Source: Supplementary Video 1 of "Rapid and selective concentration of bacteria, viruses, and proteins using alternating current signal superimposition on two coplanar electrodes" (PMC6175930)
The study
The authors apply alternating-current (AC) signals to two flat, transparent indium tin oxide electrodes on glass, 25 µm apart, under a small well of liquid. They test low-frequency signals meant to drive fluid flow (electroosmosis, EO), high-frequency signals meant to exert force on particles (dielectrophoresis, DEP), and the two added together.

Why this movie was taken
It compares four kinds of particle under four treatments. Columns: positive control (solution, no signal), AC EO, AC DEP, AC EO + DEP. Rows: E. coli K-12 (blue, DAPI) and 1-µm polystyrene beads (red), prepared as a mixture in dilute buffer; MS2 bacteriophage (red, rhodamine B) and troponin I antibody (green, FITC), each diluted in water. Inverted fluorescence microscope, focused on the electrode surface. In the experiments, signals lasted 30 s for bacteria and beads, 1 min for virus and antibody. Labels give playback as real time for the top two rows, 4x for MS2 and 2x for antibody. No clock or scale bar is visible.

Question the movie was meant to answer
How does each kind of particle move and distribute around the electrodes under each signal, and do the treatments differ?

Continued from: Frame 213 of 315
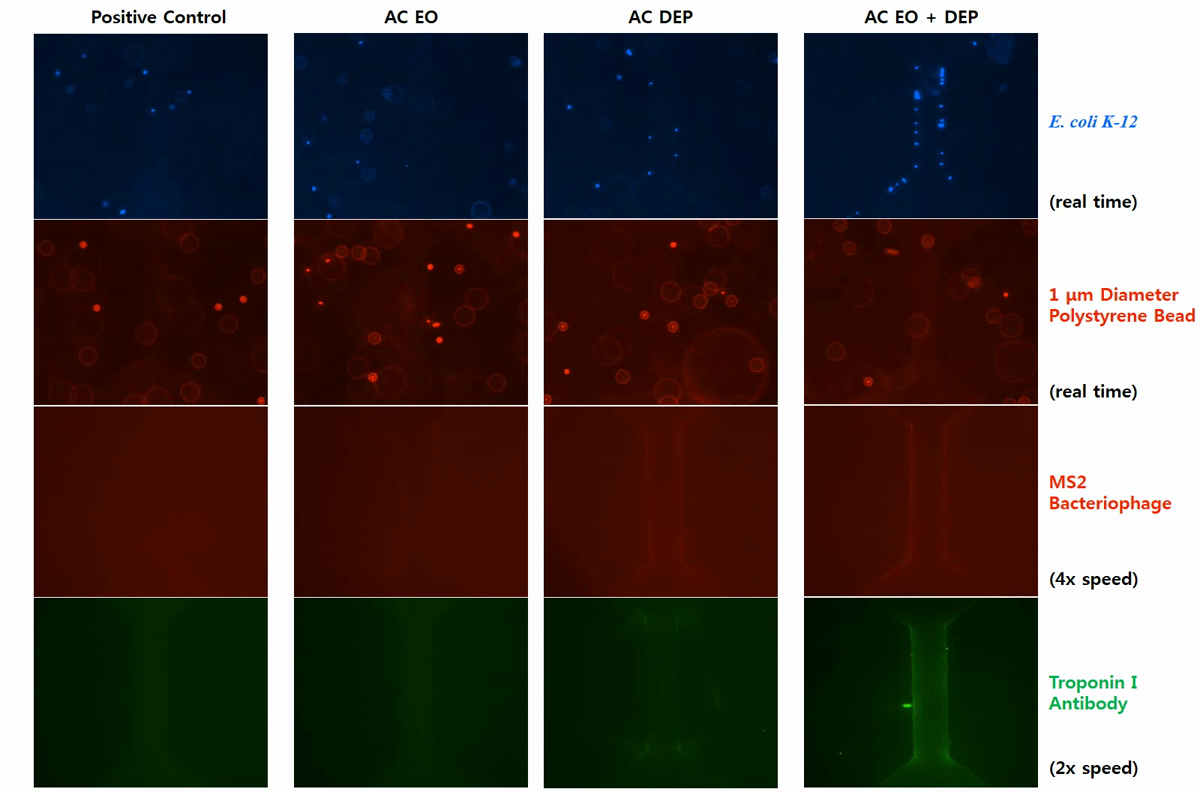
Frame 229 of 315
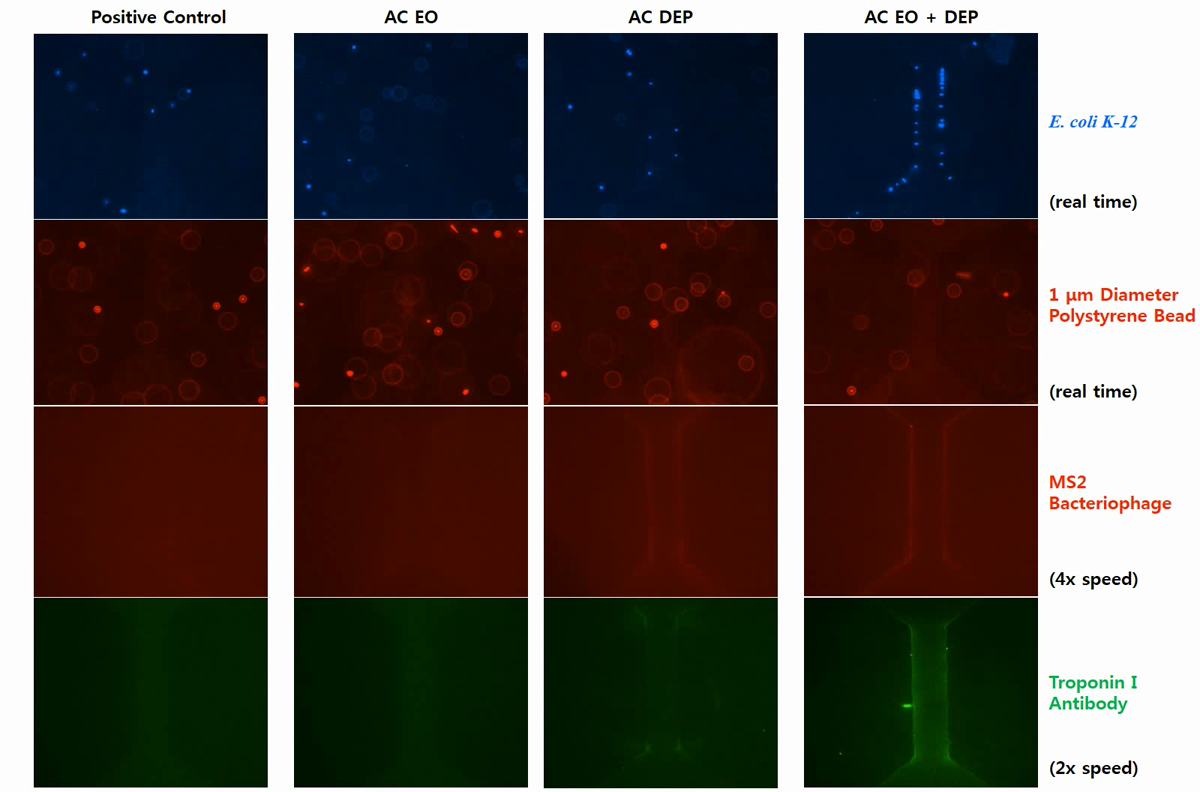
E. coli capture under EO + DEP now proceeds mostly by crowding. Near the upper ends of both gap edges, separate cells merge into brighter, nearly continuous stretches, and a new cell fills a bare site lower on one edge. Each trapped cell probably distorts the field around itself, which could help recruit neighbours, although several may simply be packing into the same strong-field zone. Beads still streak or drift outward over the electrodes, so delivery continues without their retention.

DEP alone gives a hint of attraction in action: a free cell near the upper flared corner shifts toward the gap, opposite to the beads' shared drift over the far electrode. It therefore probably moves under its own attraction to the edge, while the beads follow weak bulk flow.

Under EO alone, one bead accelerates away from the gap edge, then brakes and spreads into a ring, while cells continue outward. MS2 lines brighten under both EO + DEP and DEP, so virions are still accumulating. A faint trace also begins to outline the gap edges under EO alone, unlike the control, suggesting that flow by itself may deposit or weakly concentrate some virions. The antibody speck stays put without further growth, so it is stably held or stuck.

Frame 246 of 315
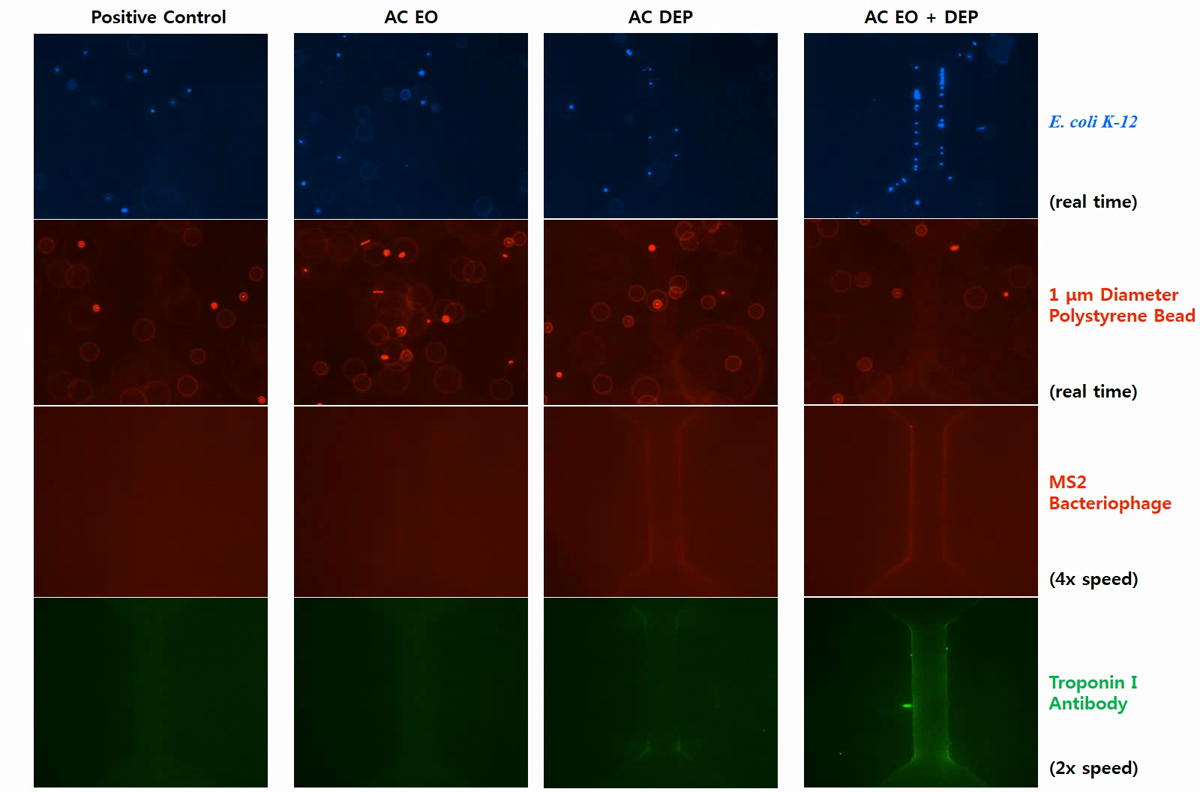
Electroosmosis alone now shows its delivery step. Several beads descend over the gap as shrinking rings and come into focus near the surface. One then shoots outward as a long streak, which soon shortens as the bead slows, while another starts outward more slowly. E. coli follow the same downward flow: about five come into or near focus as a loose cluster around the upper gap, but none has joined a line along the edges. Flow therefore brings cells close enough to be caught, and the missing step is retention.

DEP alone strengthens the case for attraction. The free cell near a lower flared corner creeps further toward the gap. Near the upper corner, the cell that had been approaching joins the edge, making six on the straight edges.

Under EO + DEP, trapped cells hold and two or three more join the lower ends of the straight edges. New cells also appear at an upper flared end and near the lower gap, while a blurred one passes over the electrode, so supply and capture both continue. MS2 changes little under EO + DEP and DEP; under EO alone its trace stays faint. Antibody remains near its plateau.

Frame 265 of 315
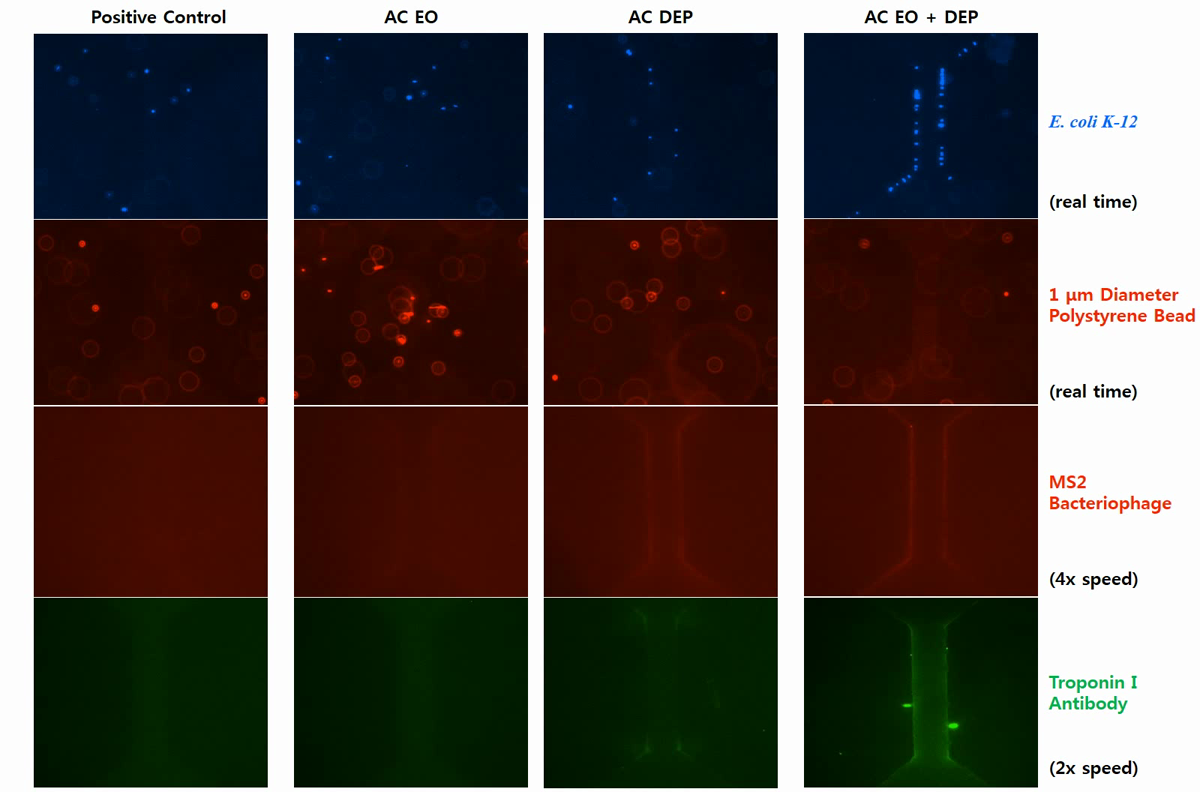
Under EO + DEP, a large antibody clump now arrives and is held. A second bright, elongated FITC speck appears abruptly at the edge opposite the first and then stays put, while the edge lines barely change. Its sudden arrival points to an aggregate carried in by flow rather than slow growth in place, though it may have stuck to the surface. Clumping should help capture, since dielectrophoretic force rises with volume.

Under EO alone, the E. coli delivered to the upper gap show what happens without retention. One sharpens into focus, but two others leave together, speeding outward over one electrode. Beads keep descending, streaking away and slowing.

Under DEP alone, the creeping cell moves diagonally onto the line of the lower flared edge and then stops there, which fits attraction to the nearest strong-field edge rather than to the gap as such. Under EO + DEP, trapped cells hold, the lower flare gains another, and a third cell joins the two at an upper flare. MS2 lines strengthen only slightly.

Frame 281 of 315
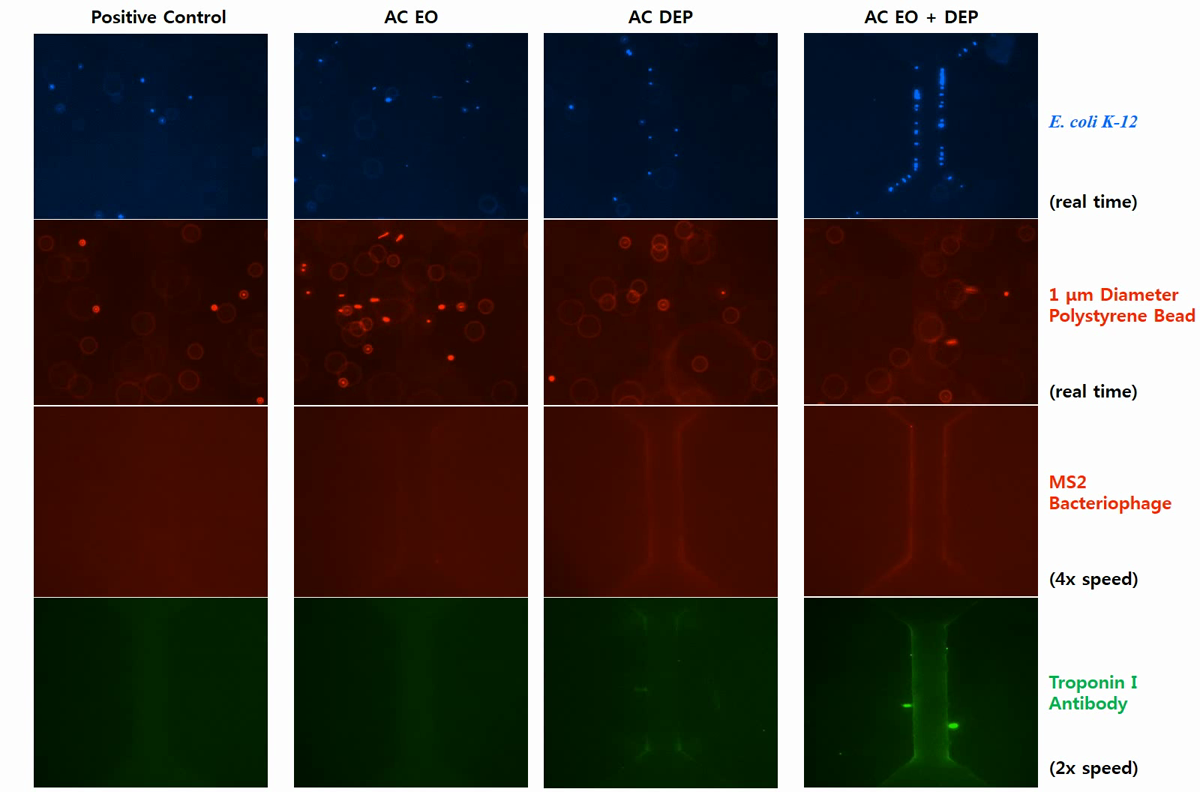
Under EO alone, the flow clears what it had just delivered. Beads crowded over the gap disperse onto both electrodes, streaking first and then slowing. Two beads arrive at the upper flared end and streak obliquely, roughly at right angles to the local edge, which suggests surface flow follows the electrode's shape. The two E. coli that left together have slowed farther out, and others pass without being held.

Under EO + DEP, trapped E. coli keep their places, and a cell appears along the other lower flared edge, so recruitment has shifted toward the ends. Beads there still descend and streak outward, so the flow has not stopped.

Under DEP alone, an E. coli cell appears just beside one edge, though its capture is not yet clear. A faint elongated antibody speck also appears at an edge, probably an aggregate captured without flow. MS2 and the antibody edge lines hold steady. The control E. coli jump together, probably a clip restart rather than a response.

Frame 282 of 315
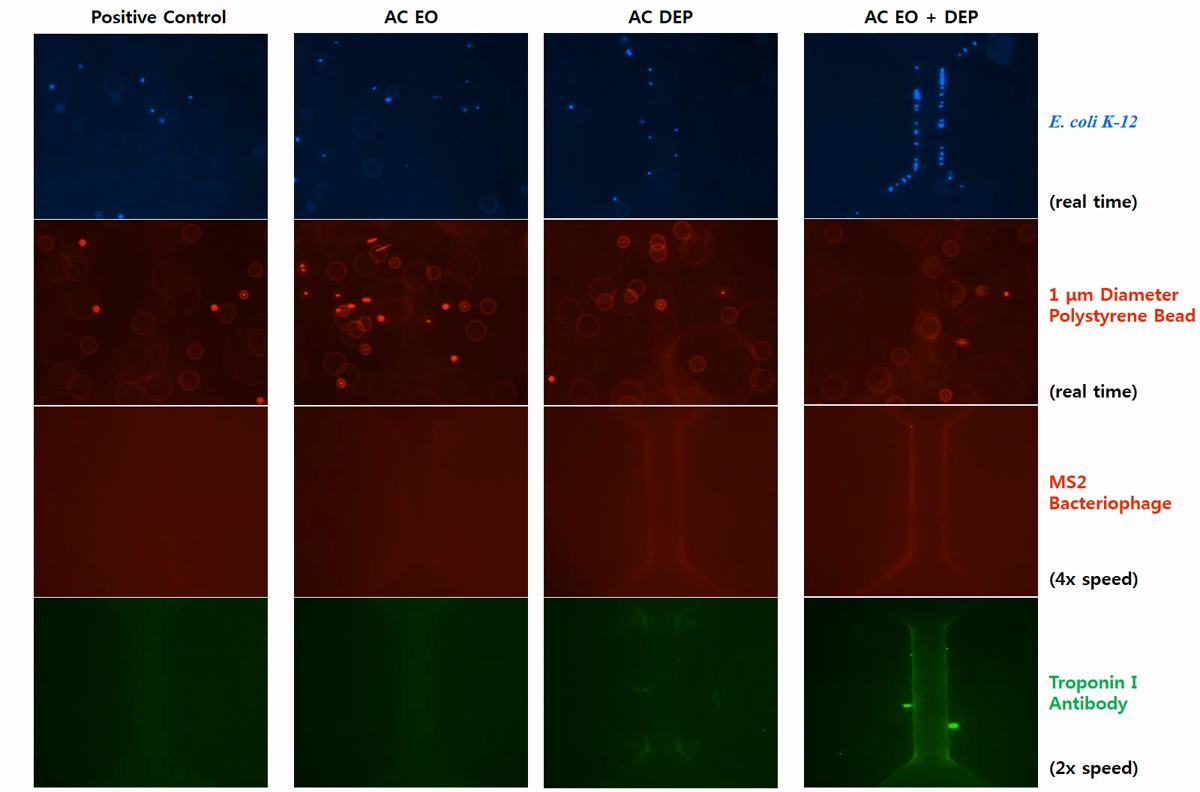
Flow clears the beads fastest near the electrode edges and progressively more slowly farther out, while nothing new is captured in this brief interval. Under EO alone, two beads at the upper flared end shoot over one electrode, still roughly at right angles to the flare. The trailing one moves farther and its streak lengthens, while the leading one is already slowing. Beads over both electrodes also move away from the gap, mostly in smaller steps. One bead beside the gap edge stays fixed, as it has since about frame 138, so it is probably stuck to the surface and shows that a lone stationary particle need not mean dielectrophoretic capture. The moving beads support surface slip driven locally at the edge and shaped by electrode geometry.

Under EO + DEP, two beads move outward and one fades, probably leaving focus, while a ring over the gap tightens as its bead probably descends. Trapped E. coli stay in place, so retention continues against active flow. DEP alone, MS2 and antibody show no resolvable change; the new antibody speck under DEP persists.

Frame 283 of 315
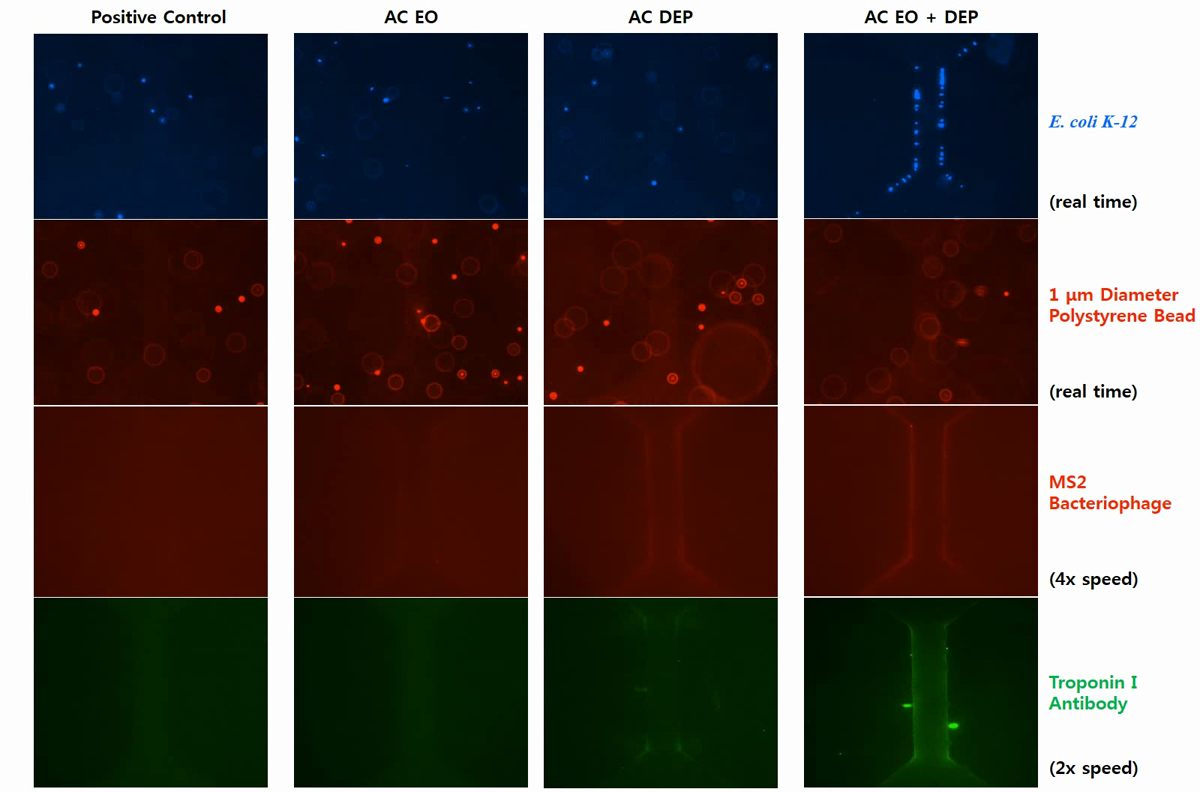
No capture or release occurs here. The DEP-alone E. coli have not been let go: cells lining the edges are replaced within one frame by a scattered population that matches the opening frames, and the DEP, EO and control beads all return to their opening arrangement at the same moment. Released cells would still lie near the edges after so short a time, and the control receives no signal, so these clips have restarted.

The restart gives a useful before-and-after comparison. With DEP alone, E. coli go from scattered, with perhaps two cells near the gap edges, to six on the straight edges and about three more on the flares, which supports slow but real capture. EO beads return to round spots and rings without streaks, as expected before flow begins.

In the EO E. coli clip, which runs on, cells still move away from the gap on both sides, and the one nearest it moves farthest. Cells under EO + DEP stay trapped, and MS2 and antibody are unchanged.

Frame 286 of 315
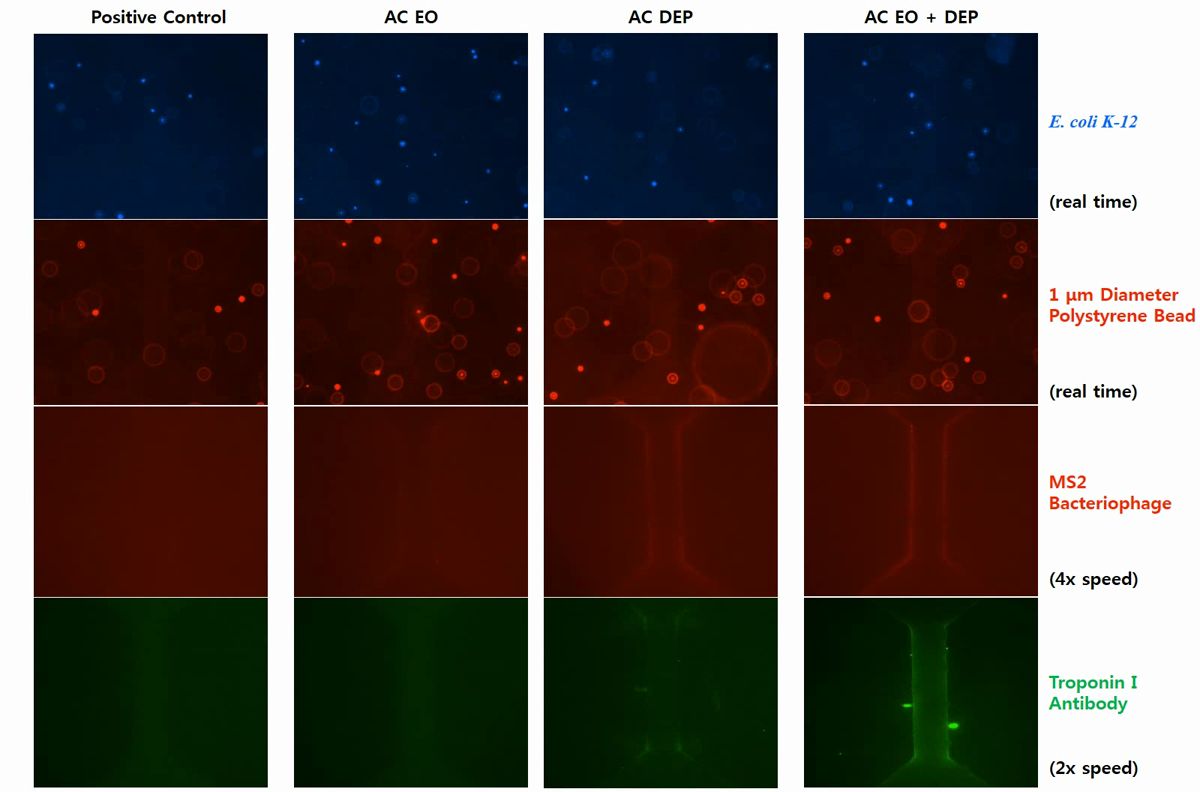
The EO + DEP *E. coli* have not been released. Lined-up cells give way within a single step to the same scattered arrangement seen at the opening, too fast for micrometre-scale cells to diffuse away, and the bead streaks become round spots and rings in the same step. The EO *E. coli* clip changes too, so these clips have restarted, as the others did just before.

The restart shows the net effect of the combination. About nine sharp cells, scattered over gap and electrodes, become roughly thirty resolvable spots, about 22 on the straight edges and the rest mostly on the flares, with hardly any free cells left in focus. Fused stretches make that a minimum. It is well beyond the nine or so held under DEP alone, from a similar starting number, so flow probably supplied cells from deeper liquid. Beads do the reverse: sharp ones over the electrodes become scarce, and those remaining are mostly rings near the gap or moving outward.

EO alone starts with several cells near the gap and ends without edge lines, confirming transport without retention. MS2 and antibody are unchanged.

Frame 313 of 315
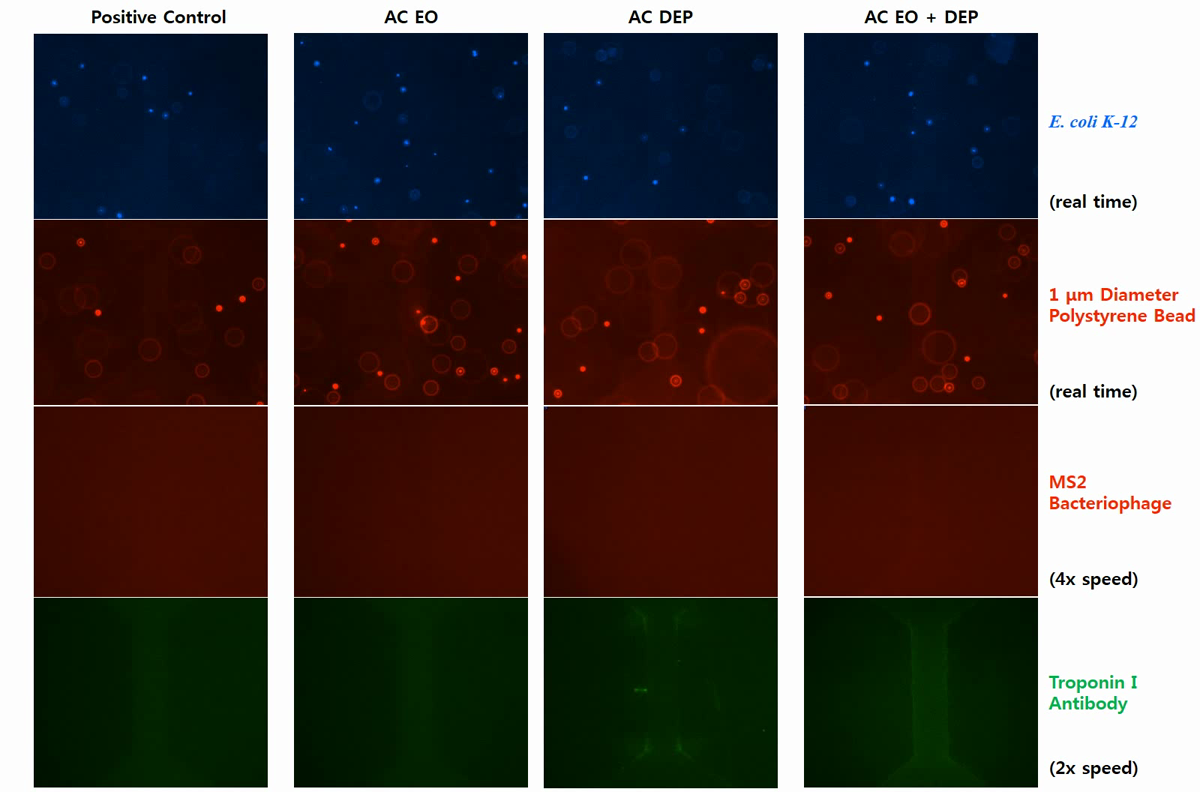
Antibody under EO + DEP starts gathering again, but only because its clip has restarted. Its edge lines and both clumps vanish together in one step, too abruptly for clumps that size to diffuse away, and the panel becomes identical to the opening. A weak band along the gap remains, as in the control. FITC signal then rises across the gap and begins to outline the edges. This is the same recording replayed, so it shows the order of accumulation without being a replicate. The broad rise within the gap suggests that antibody also collects over or on the glass, whereas MS2 marked mainly the edges.

MS2 lines, which kept strengthening up to their last frames, later vanish under EO, DEP and EO + DEP within two or three frames of each other, leaving the opening haze, so these clips restart too. The comparison confirms that DEP and EO + DEP concentrate MS2 from an even suspension. EO alone had left only a faint outline at edges and corners, absent from the control.

E. coli and beads only jitter or drift slightly in all treatments, matching their pre-signal behaviour. The antibody speck under DEP alone stays held.

